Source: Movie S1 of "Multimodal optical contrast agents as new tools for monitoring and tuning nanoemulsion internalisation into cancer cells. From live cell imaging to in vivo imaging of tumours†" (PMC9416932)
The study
The authors make two fluorescent dyes, D1 and D2, load them into oil-in-water nanoemulsion droplets, some coated with PEG, and use several kinds of optical imaging to follow the droplets and dyes with live cancer cells and in mice.

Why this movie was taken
It follows live human U87 cells, a glioblastoma model, after PEG-coated droplets carrying dye D1 (NE[D1]-PEG) are added to the imaging medium. The same field is shown in four panels: bright-field with the clock (top left), confocal fluorescence excited at 561 nm (top right), and two-photon fluorescence excited at 820 nm (bottom left) and 1020 nm (bottom right). White in the three fluorescence panels is dye emission, collected at 610-800 nm; no other marker is described. The clock appears to be hours:minutes after addition, 00:02 to 00:46, in 29 frames, so roughly 1.5 min apart. 63x water objective; no scale bar.

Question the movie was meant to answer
Where is dye signal seen relative to the cells, and does it change over time, and if so how?

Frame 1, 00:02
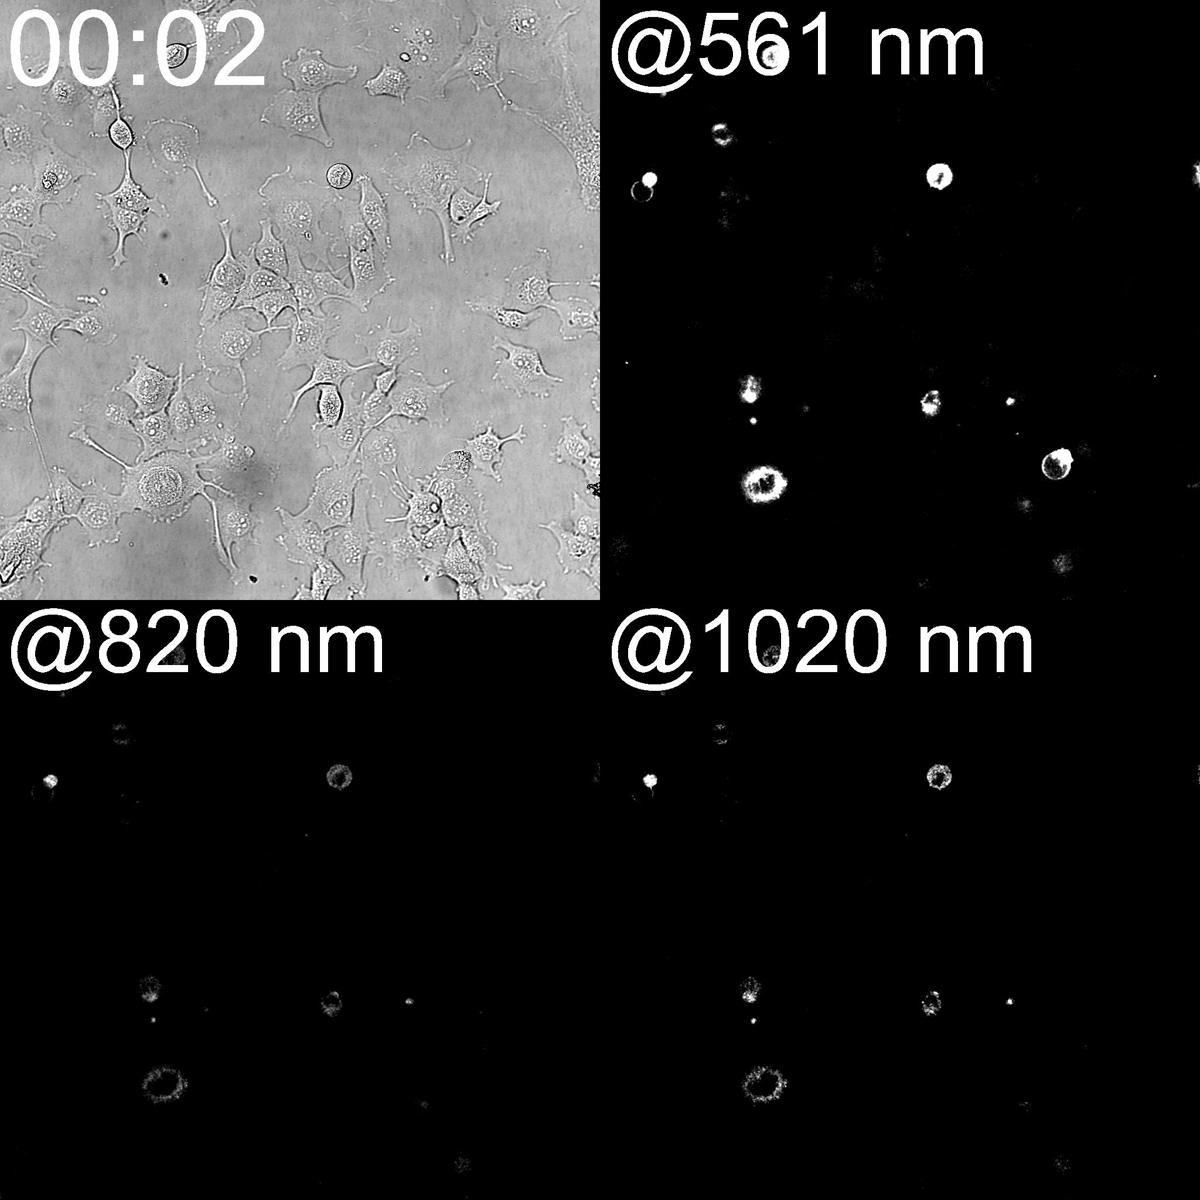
The system is a sparse culture of living U87 glioblastoma cells, mostly flat and spread with long processes, now bathed in PEG-coated oil droplets that carry the dye D1. Dye could reach the cell interior in two ways: the cell could endocytose whole droplets and carry them inward in vesicles, usually over many minutes, or dye could leave the oil and partition into cell membranes and lipid stores, which can be faster. In other systems, PEG reduces droplet sticking to cell surfaces. The movie tests where dye builds up and how quickly, but dye emission alone cannot show whether a droplet is intact.

At 2 minutes, labelling is very uneven. Most spread cells are nearly dark, while a handful of rounded or compact cells and one very large spread cell already emit strongly. In the large cell, dye surrounds a dark nucleus, so it lies in the perinuclear cytoplasm and is largely excluded from the nucleus. Both two-photon channels show the same ring more faintly.

The spherical cell at the upper centre carries a dark, dye-free bar across its bright cytoplasm, with a matching bar in bright-field, so it is probably in mitosis with its chromosomes on a plate. Some bright cells are therefore bright because rounding stacks more cytoplasm in the optical section; others may be damaged and permeable. The medium is dark, so free droplets are not detectable at this display setting.

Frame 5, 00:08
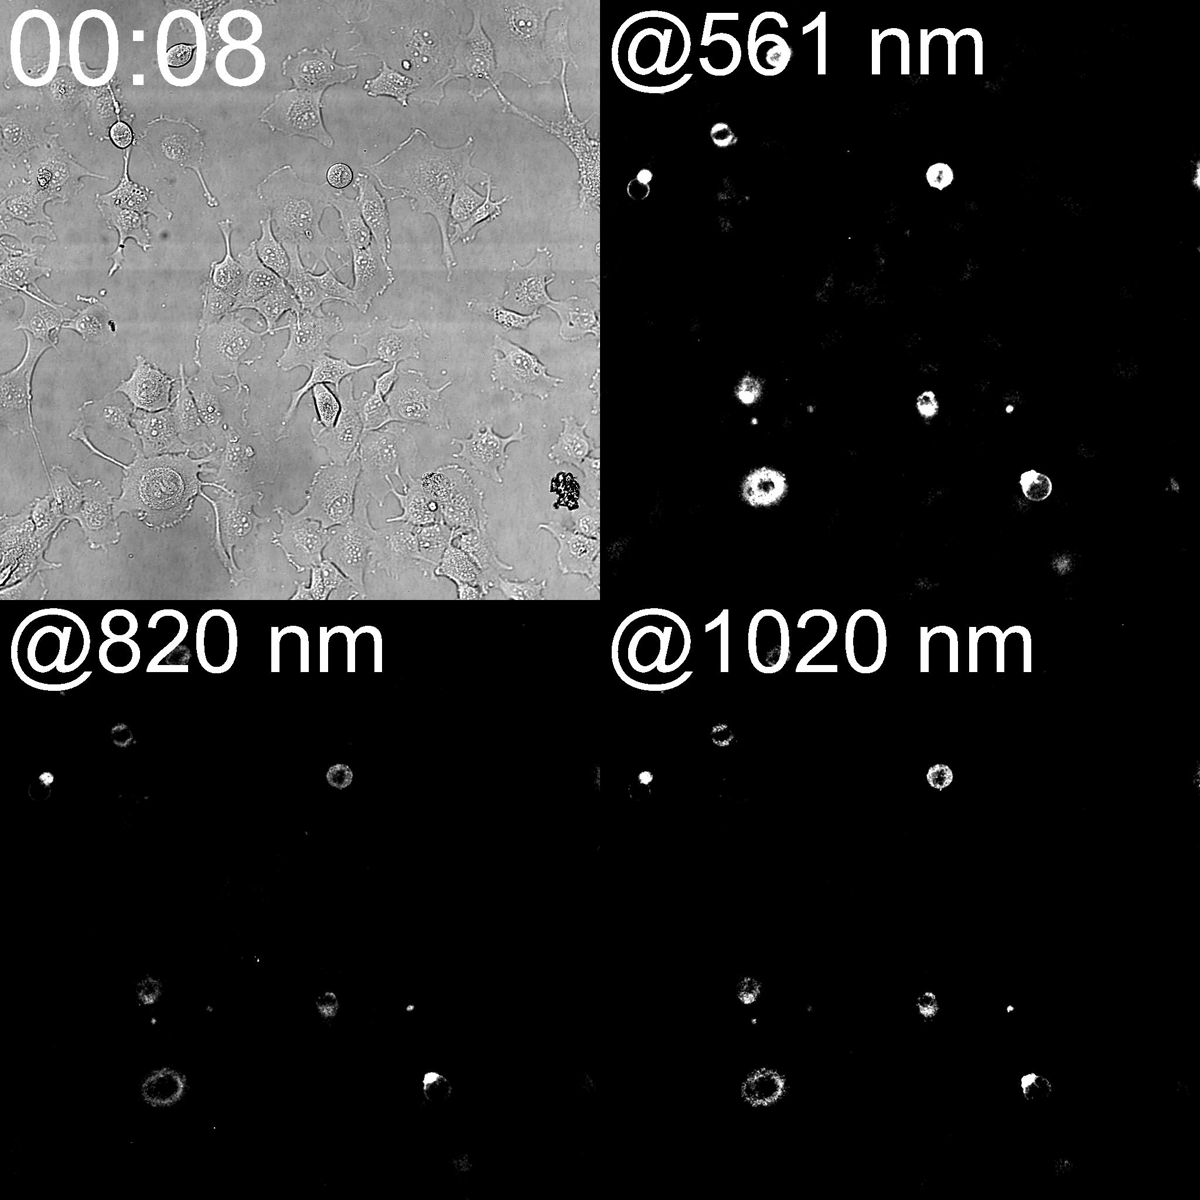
The already labelled cells keep loading dye over these six minutes, while most spread cells stay nearly dark with at most faint cytoplasmic haze. The gain is clearest in the small cell on the thin process near the upper edge: its two-photon signal about doubles between 00:03 and 00:08, and its lemon-shaped body draws in toward a sphere. Its label sits on either side of a dark band, and a faint bar shows there in bright-field, so it is probably a cell in early mitosis gathering its chromosomes, with dye held in the surrounding cytoplasm. Rounding lifts more cytoplasm into the section and could supply part of its rise. The upper-centre sphere gains more modestly, about 15% in both two-photon channels, without changing size, which points to some real uptake.

A rounded body with a bright cap and thin rim moves across the neighbouring cells, so it is probably loosely attached, perhaps a detached or dying cell. Its appearance in the two-photon channels therefore reflects movement into the section rather than uptake.

The dim cells are not inert: one spread cell pushes a broad lamella toward the round bright cell. Low labelling thus coexists with active motility, which fits slow delivery to healthy cells but does not reveal the route.

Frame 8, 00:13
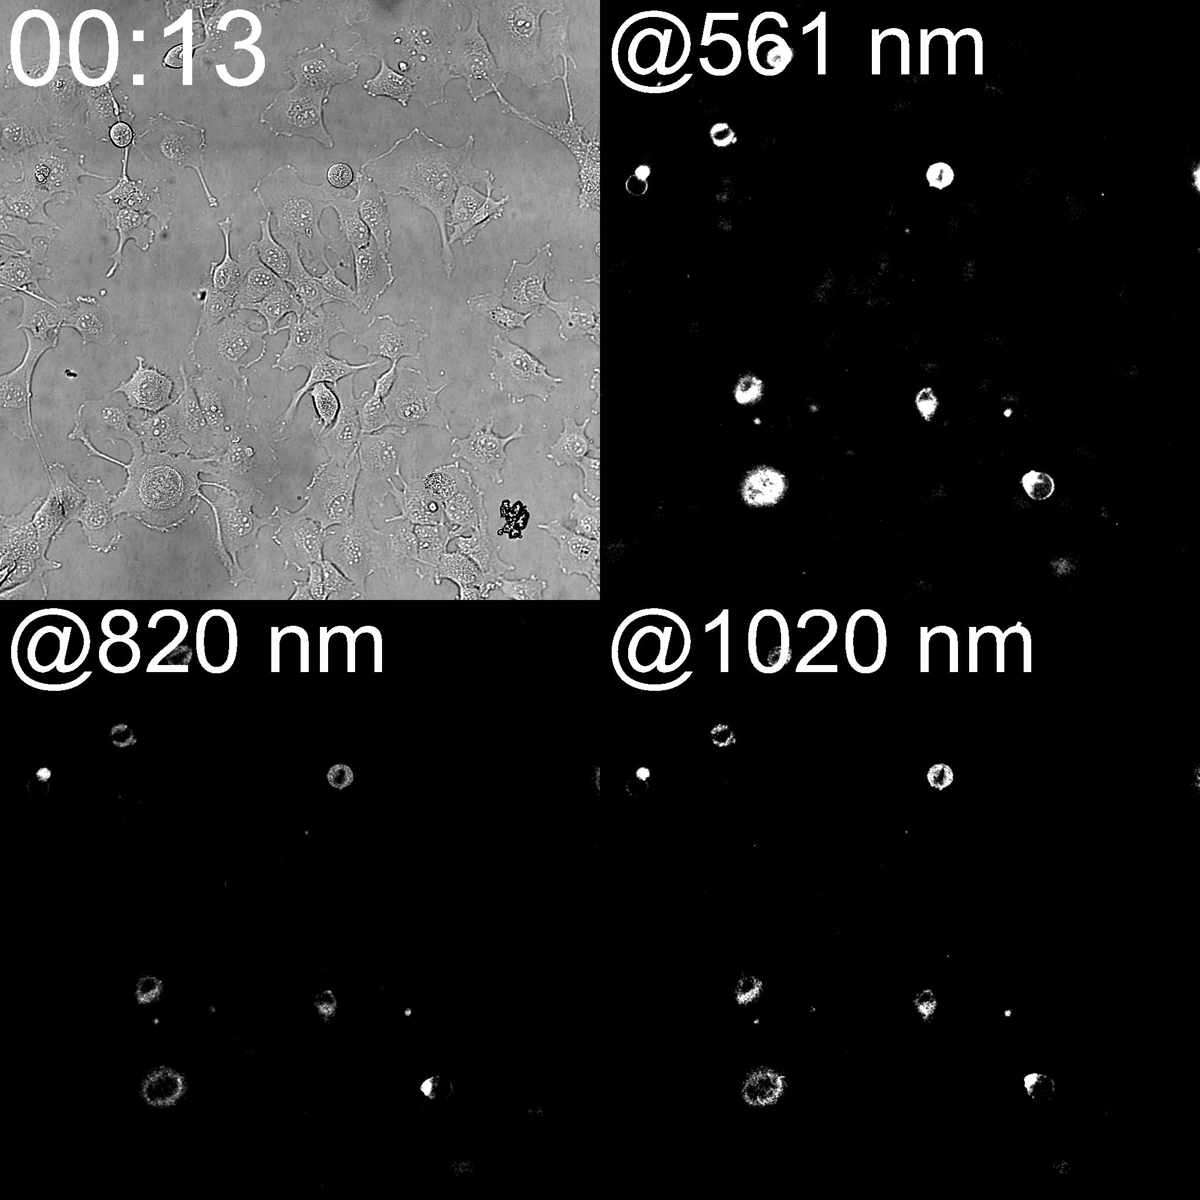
Dye stays concentrated in the same few compact or rounded cells, and most spread cells remain almost dark, so eleven minutes of further exposure have produced no general wave of uptake.

The clearest change is in the very large cell: its dark nuclear centre progressively fills at 561 nm, yet both two-photon channels still show a ring. Dye is therefore unlikely to be flooding the nucleus. The confocal section is probably catching labelled cytoplasm above or below it, because the cell has changed shape or focus has shifted. The softer nuclear outline in bright-field fits either cause. The compact cell just above it does the reverse, its patchy label opening into a crescent around a dark, probably nuclear, centre, so neither pattern is safe evidence of dye moving between compartments.

Two rounded bodies keep a bright cap on a thin rim. They may be damaged cells whose dye-rich membranes or lipid are pushed aside by a swollen, dye-poor compartment, but no viability marker tests this.

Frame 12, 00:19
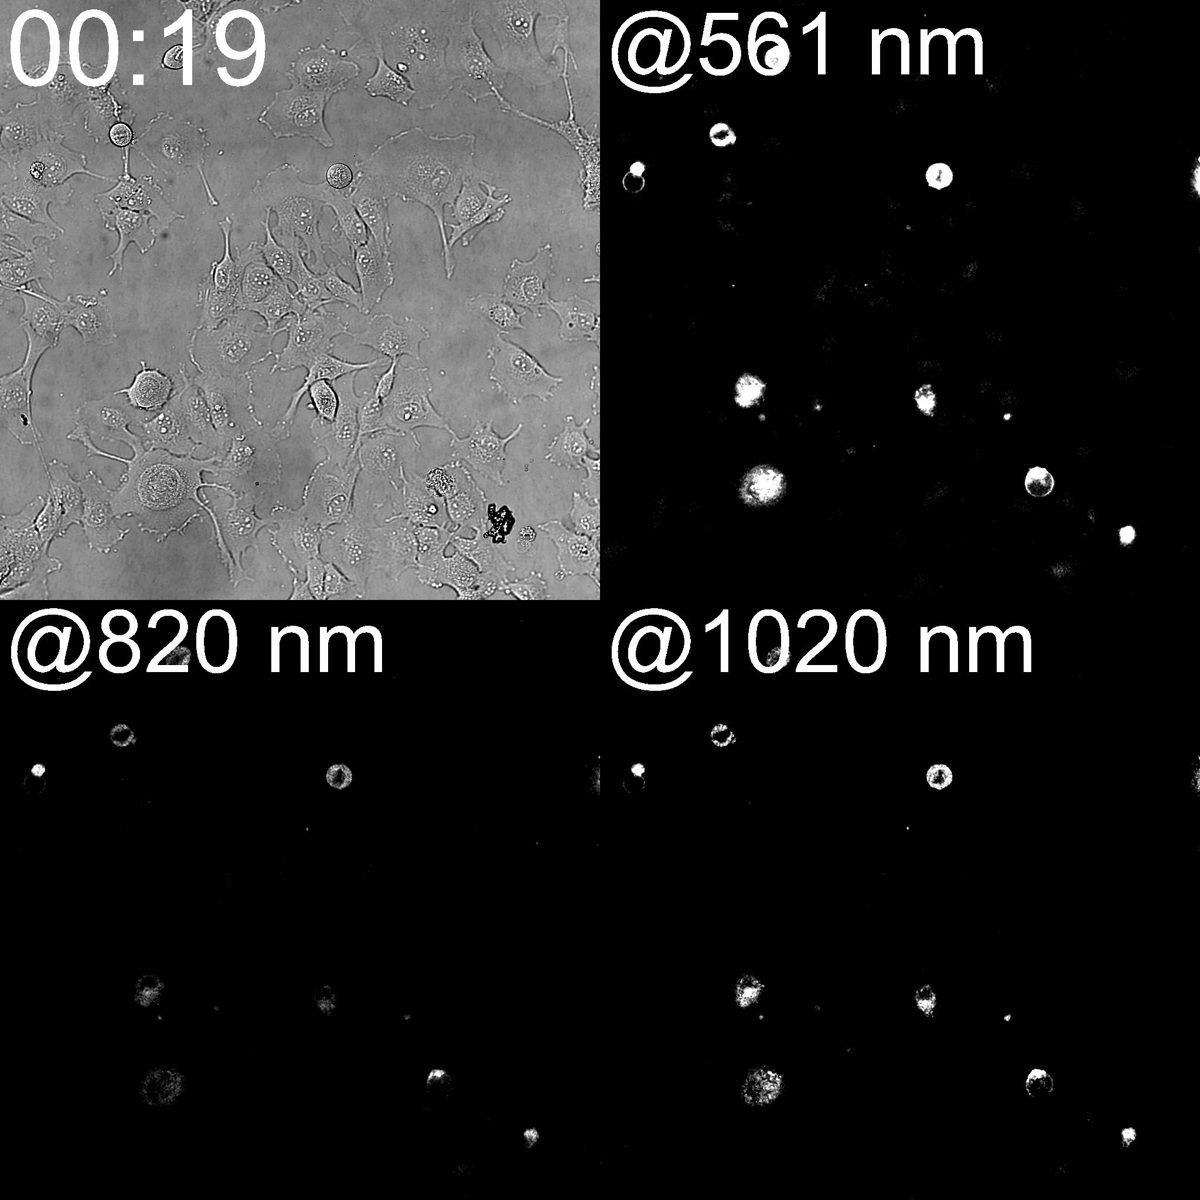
The compact cell above the very large cell is rounding up: its angular edges draw in, leaving short spikes that are probably retraction fibres. It may be preparing to divide or losing adhesion. Its dark centre fills with signal at 561 nm, and the very large cell now also loses its clear ring at both two-photon wavelengths. Changed cell height or focal plane still explains this better than dye entering nuclei. Every cell looks dimmer at 820 nm at 00:19, but this is a one-frame dip across the field and says nothing about dye loss.

The small round cell on the thin process now shows a sharp central bar in bright-field that matches its dye-poor band, as expected for chromosomes aligned at metaphase. The upper-centre sphere also keeps its bar, so at least two of the brightest cells are probably dividing rather than damaged.

That sphere has kept a constant outline since 00:03, yet its 820 nm signal had risen by about half by 00:18. It is therefore probably taking up dye while in mitosis. In other human cells clathrin-mediated endocytosis is shut down from early mitosis until late anaphase [PMC3924242], so this gain hints at direct dye transfer or a clathrin-independent route.

A rounded body drifts in beside the debris, already labelled on arrival, while the capped body's cap swings around its rim, so both are probably loosely attached. Most spread cells stay nearly dark.

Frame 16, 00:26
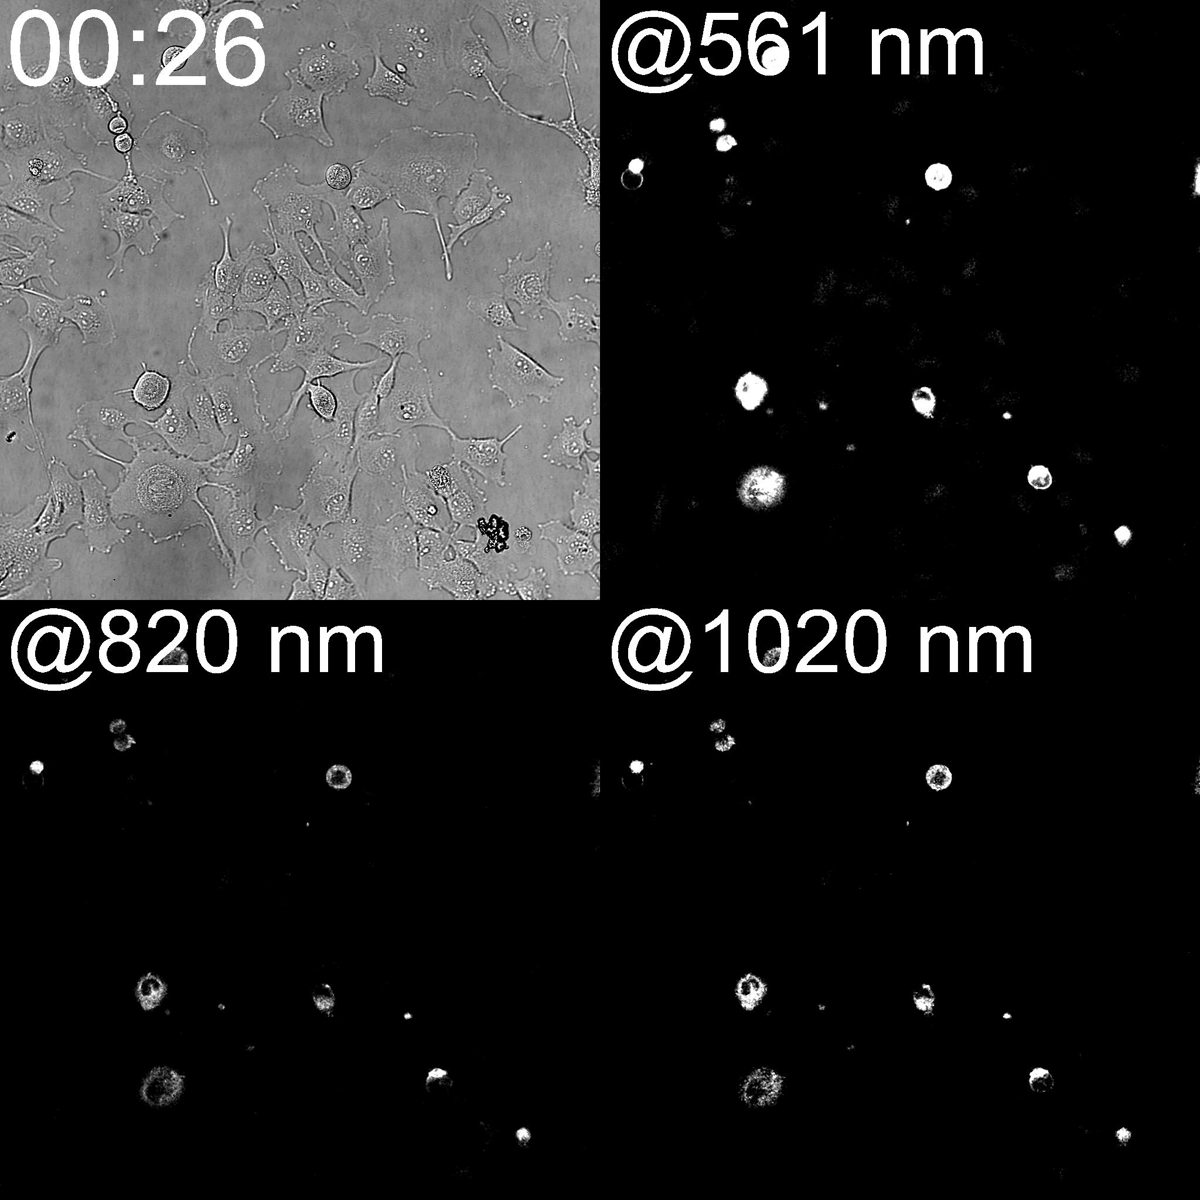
The small round cell on the thin process divides, confirming that it was in mitosis. Its central bar is lost by 00:21; at 00:22 two parallel bars face each other across an elongated body with a constricted waist, as expected for separated chromosome sets in late anaphase, and two round daughters sit end to end by 00:24, each with a bar near the shared cleft. In the usual mechanism, the spindle separates the chromosomes and an actomyosin ring pinches the cytoplasm. Both daughters carry dye in all three channels, so the parent's labelled cytoplasm is shared between them, and strong labelling is compatible with a living, dividing cell.

The upper-centre sphere loses its own dye-free bar at 561 nm between 00:21 and 00:26 while staying round, and its two-photon dark centre becomes broader. Its chromosomes may be starting to separate, or the plate may be tilting.

The compact cell above the very large cell becomes smoother and rounder, and two-photon signal now rings a dark centre; it may be entering mitosis too. Rounding probably contributes to its brightness by stacking labelled membrane into a taller cell. The capped body shrinks and its thin rim closes onto the cap, which fits a collapsing dead or dying cell, though it could also be turning.

Spread cells show more haze at 561 nm than at 00:19, though still very faint, probably the start of a slow uptake trend.

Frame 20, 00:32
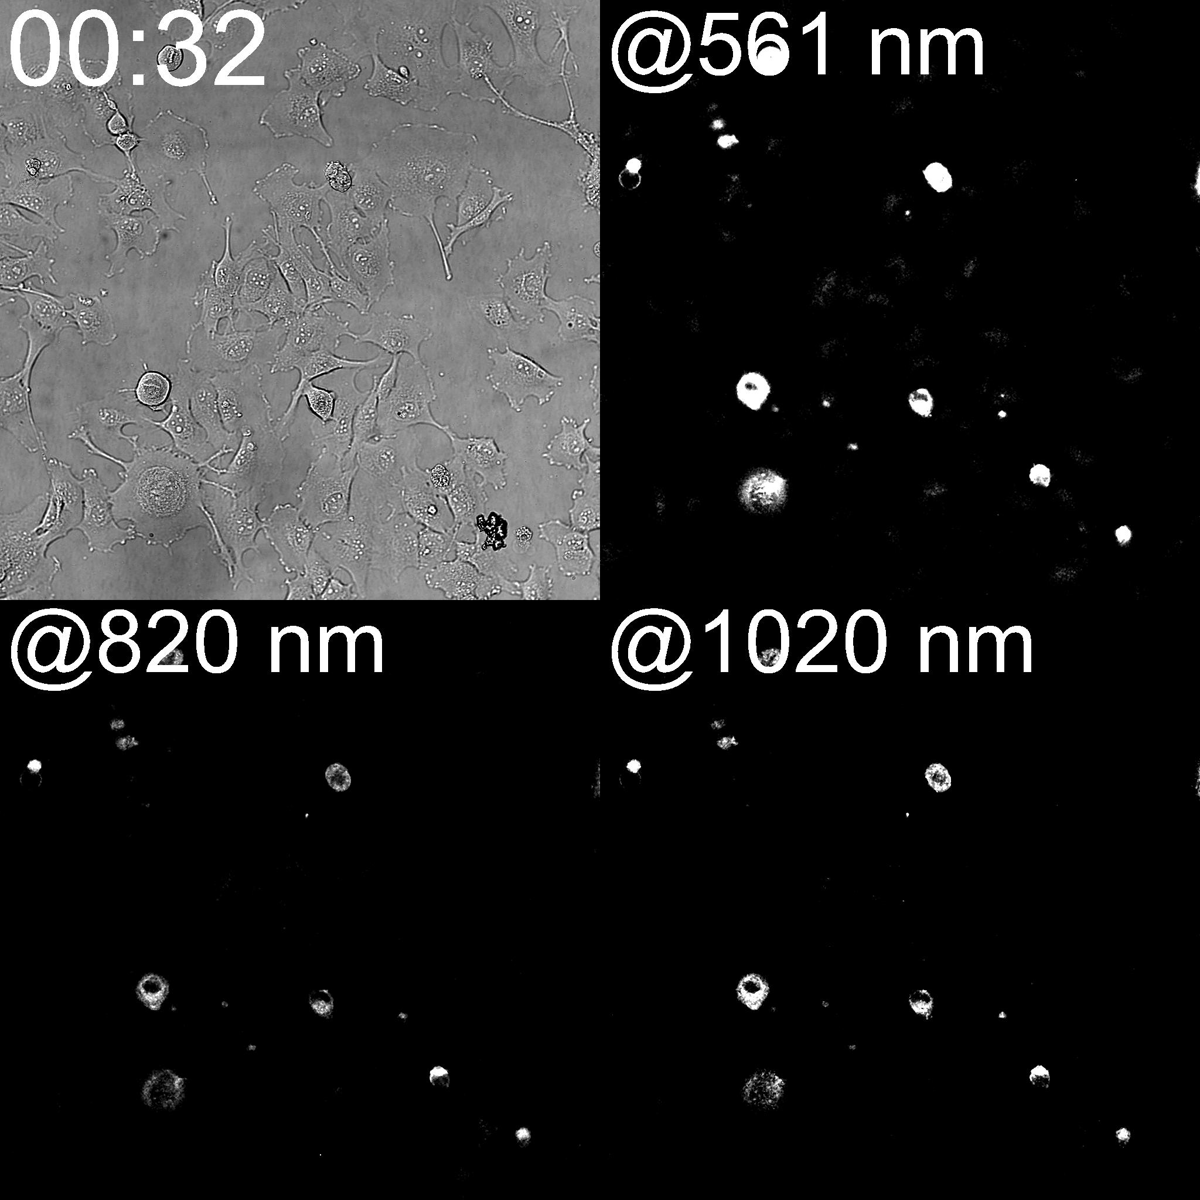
The mitotic cells move further through division, and dye follows their cytoplasm. The compact cell above the very large cell is now a smooth sphere held by thin retraction fibres. Its irregular dark centre sharpens into a compact oval in all three channels, probably chromosomes gathering within dye-rich cytoplasm, which supports mitotic entry.

The round bright cell at the upper centre keeps its ring until about 00:30, then becomes oval with a knobbly outline. This could be anaphase elongation with membrane blebbing, as cortical tension changes before cleavage. Apoptotic blebbing remains possible because no furrow is visible yet.

The two daughters lose their round outlines and begin to flatten along the process, while the upper one dims. That fits the idea that rounding increases apparent brightness, although lost focus could also dim it.

In the spread cells, haze at 561 nm becomes slightly clearer as cytoplasmic patches, consistent with slow uptake, but they remain far dimmer than the rounded cells.

